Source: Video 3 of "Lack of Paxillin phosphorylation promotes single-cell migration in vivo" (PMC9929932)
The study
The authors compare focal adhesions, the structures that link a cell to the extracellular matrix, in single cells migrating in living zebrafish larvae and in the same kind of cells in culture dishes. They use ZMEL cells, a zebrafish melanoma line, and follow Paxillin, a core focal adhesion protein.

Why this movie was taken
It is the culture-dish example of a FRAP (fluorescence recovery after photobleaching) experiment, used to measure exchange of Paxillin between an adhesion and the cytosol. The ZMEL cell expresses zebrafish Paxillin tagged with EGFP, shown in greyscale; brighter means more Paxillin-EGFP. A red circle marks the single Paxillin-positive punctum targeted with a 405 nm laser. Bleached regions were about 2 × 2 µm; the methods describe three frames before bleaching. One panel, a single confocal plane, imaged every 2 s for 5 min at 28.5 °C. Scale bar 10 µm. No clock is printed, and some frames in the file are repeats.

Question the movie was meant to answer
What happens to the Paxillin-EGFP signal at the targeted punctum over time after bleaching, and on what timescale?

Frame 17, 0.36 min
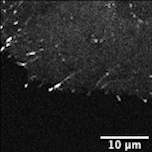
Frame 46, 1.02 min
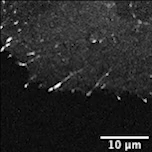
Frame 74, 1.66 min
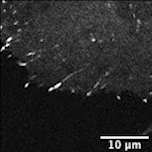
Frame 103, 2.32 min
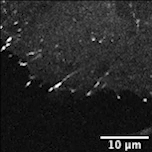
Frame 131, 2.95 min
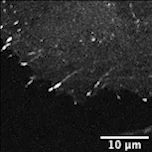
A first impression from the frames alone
One bleached adhesion refills as two separate Paxillin sites, and the inner one keeps growing after the edge plaque plateaus. Seen: before bleaching the plaque runs into a continuous streak. Afterwards the edge plaque rises over about a minute and levels off. The inner segment keeps gaining for minutes, ends brighter than the plaque, and the stretch between them becomes a lasting gap (early frames such as 0.70 min still show faint continuity). Known: one exchanging pool of stable binding sites should approach a plateau, not split in space. Inference: Paxillin sites were redistributed along one actin-linked structure. Options are a second adhesion growing on the same bundle, load moving inward, or LIM-domain Paxillin gathering at a strained or light-damaged stretch of stress fibre, as described for LIM proteins in other cells. Part of the 'immobile' fraction at the plaque could then be lost binding sites. The ring graphic and display clipping hide the segment's exact starting level.

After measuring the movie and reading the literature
Bleached adhesion refills unevenly along an existing beaded streak
In one cell, the tip of a bleached cell-matrix adhesion refilled within about a minute while a spot about 2.6 micrometres further in kept brightening for nearly five minutes, but a figure in the paper shows that this inner spot was already there and bright before bleaching, so one adhesion did not become two.

Two things could not be tested: whether the inner segment ends above its prebleach brightness, and whether the dark gap is bleached Paxillin still bound or binding sites lost. Everything below rests on one bleached adhesion in one cell.

The two time courses the first reader described are real. Over 144 distinct post-bleach images the edge tip recovers with a half-time near 20 s and is roughly level after a minute, whereas a segment about 2.6 µm inward climbs throughout and ends brighter, 137 against 121 grey levels. Their slopes after 60 s differ clearly. The stretch between them stays dark. Cytosol, background and the neighbouring adhesion's large lobe are steady, so drift, focus and general brightening do not explain it.

The starting point was misread. The movie's ring hides the inner segment before bleaching, but Figure 2A shows the same cell with a thin dashed ring, and the segment is already there and bright. The prebleach profile already dips at about 1.0, 1.9 and 3.7 µm. So no adhesion became two. What fails to return is the inner half of the plaque and a small bead behind it. Legerstee and colleagues found stably bound Paxillin mostly in the proximal half of adhesions, and about six minutes to final recovery near 60%. That would give such a gap and a slow return, but it is an inference here.

Evidence against this ordinary reading should be stated. Only 1 of 43 other stationary puncta gained as fast over 60-290 s, and 2 of 43 in later windows. Between 60 and 170 s the inner segment gained while the plaque slipped back and the neighbouring streak did not change. This leaves redistribution at about 20%. A slow single exponential fits the inner segment nearly as well as exponential plus growth, so part of its distinctiveness may simply be slow exchange.

Beading itself needs no bleaching: an unbleached streak in Video 5 forms as collinear lobes, and the one other FRAP target, in Video 4, recovers as one body. Recruitment to damaged stress fibres fits poorly, since those events dissipate within minutes.

The paper's FRAP plots, Figures 2B, 3F and S4D, pool whole regions and stop at 150 s; the passages read do not mention the inner segment. What remains is a caution: one box per adhesion can average parts that recover differently.

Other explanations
1. Redistribution: the inner segment grows into a stronger adhesion while proximal plaque sites are lost (about 20%). For: sustained rise, ends brighter than the plaque, plaque dips over 60-170 s while the inner segment gains, few unbleached puncta match it, gap persists. Against: segment and dips existed beforehand; the plaque recovers its slow upward creep later; no evidence that material or load moves between them. Test needed: second marker and unclipped prebleach data; not available.

2. LIM-domain recruitment to a strained or light-damaged stress fibre (about 5%). For: 405 nm exposure; Paxillin gathers at strained and mechanically damaged fibres. Against: published events accumulate rapidly and dissipate within 10 min on a thinning, elongating stretch; here the rise is slow and monotonic at a fixed, pre-existing site. No actin channel, so untested.

3. Focus, drift, clipping or general brightening as main cause (about 5%). Against: cytosol and background flat, drift below 1 px, large neighbouring lobe nearly constant. Clipping makes the plaque's recovery fraction an upper bound.

4. GFP reversible photoswitching and others (about 5%). Could add to early recovery; minutes of rise at one site are not expected from it (inference).

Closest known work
Nearest: PMC6639384 (Legerstee 2019; passages read; the FRAP method the source cites). Same: Paxillin takes about 6 min to reach about 60% of prebleach, and its stably bound fraction lies in clusters mostly in the proximal half of adhesions. Differs: photoconversion and whole-adhesion FRAP; in the passages read, no inner segment outgrowing the tip. Left as new: one example of tip, gap and inner segment recovering differently after one bleach.

PMC3749209 (passages read) and PMC3711034 (passages read): transient Paxillin at strained or mechanically damaged stress fibres. Same protein and fibre context; differs in rapid rise, decay and trigger.

PMC8610420 (passages read): stress fibres in migrating fly follicle cells carry several Paxillin-GFP adhesions along their length. Same: collinear internal adhesions without bleaching. Differs: tissue, treadmilling.

PMC4169462 (not opened; abstract): GFP photoswitching as a FRAP artefact.

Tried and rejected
Prebleach level under the ring from luma: ring essentially opaque (89 over the streak, 72-81 elsewhere); Fig. 2A used by eye. Drift or focus: rejected. Inward sliding: rejected. My first draft said several unbleached puncta grow as fast; that used a 3 x 3 maximum and included a shifted adhesion (gain at 32,80 paired with loss at 26,85) and a newly formed one (75,103). With fixed ROIs and stationary puncta only, the count is 1 or 2 of 43, so the claim was narrowed. Strain-site flash: time course does not match.

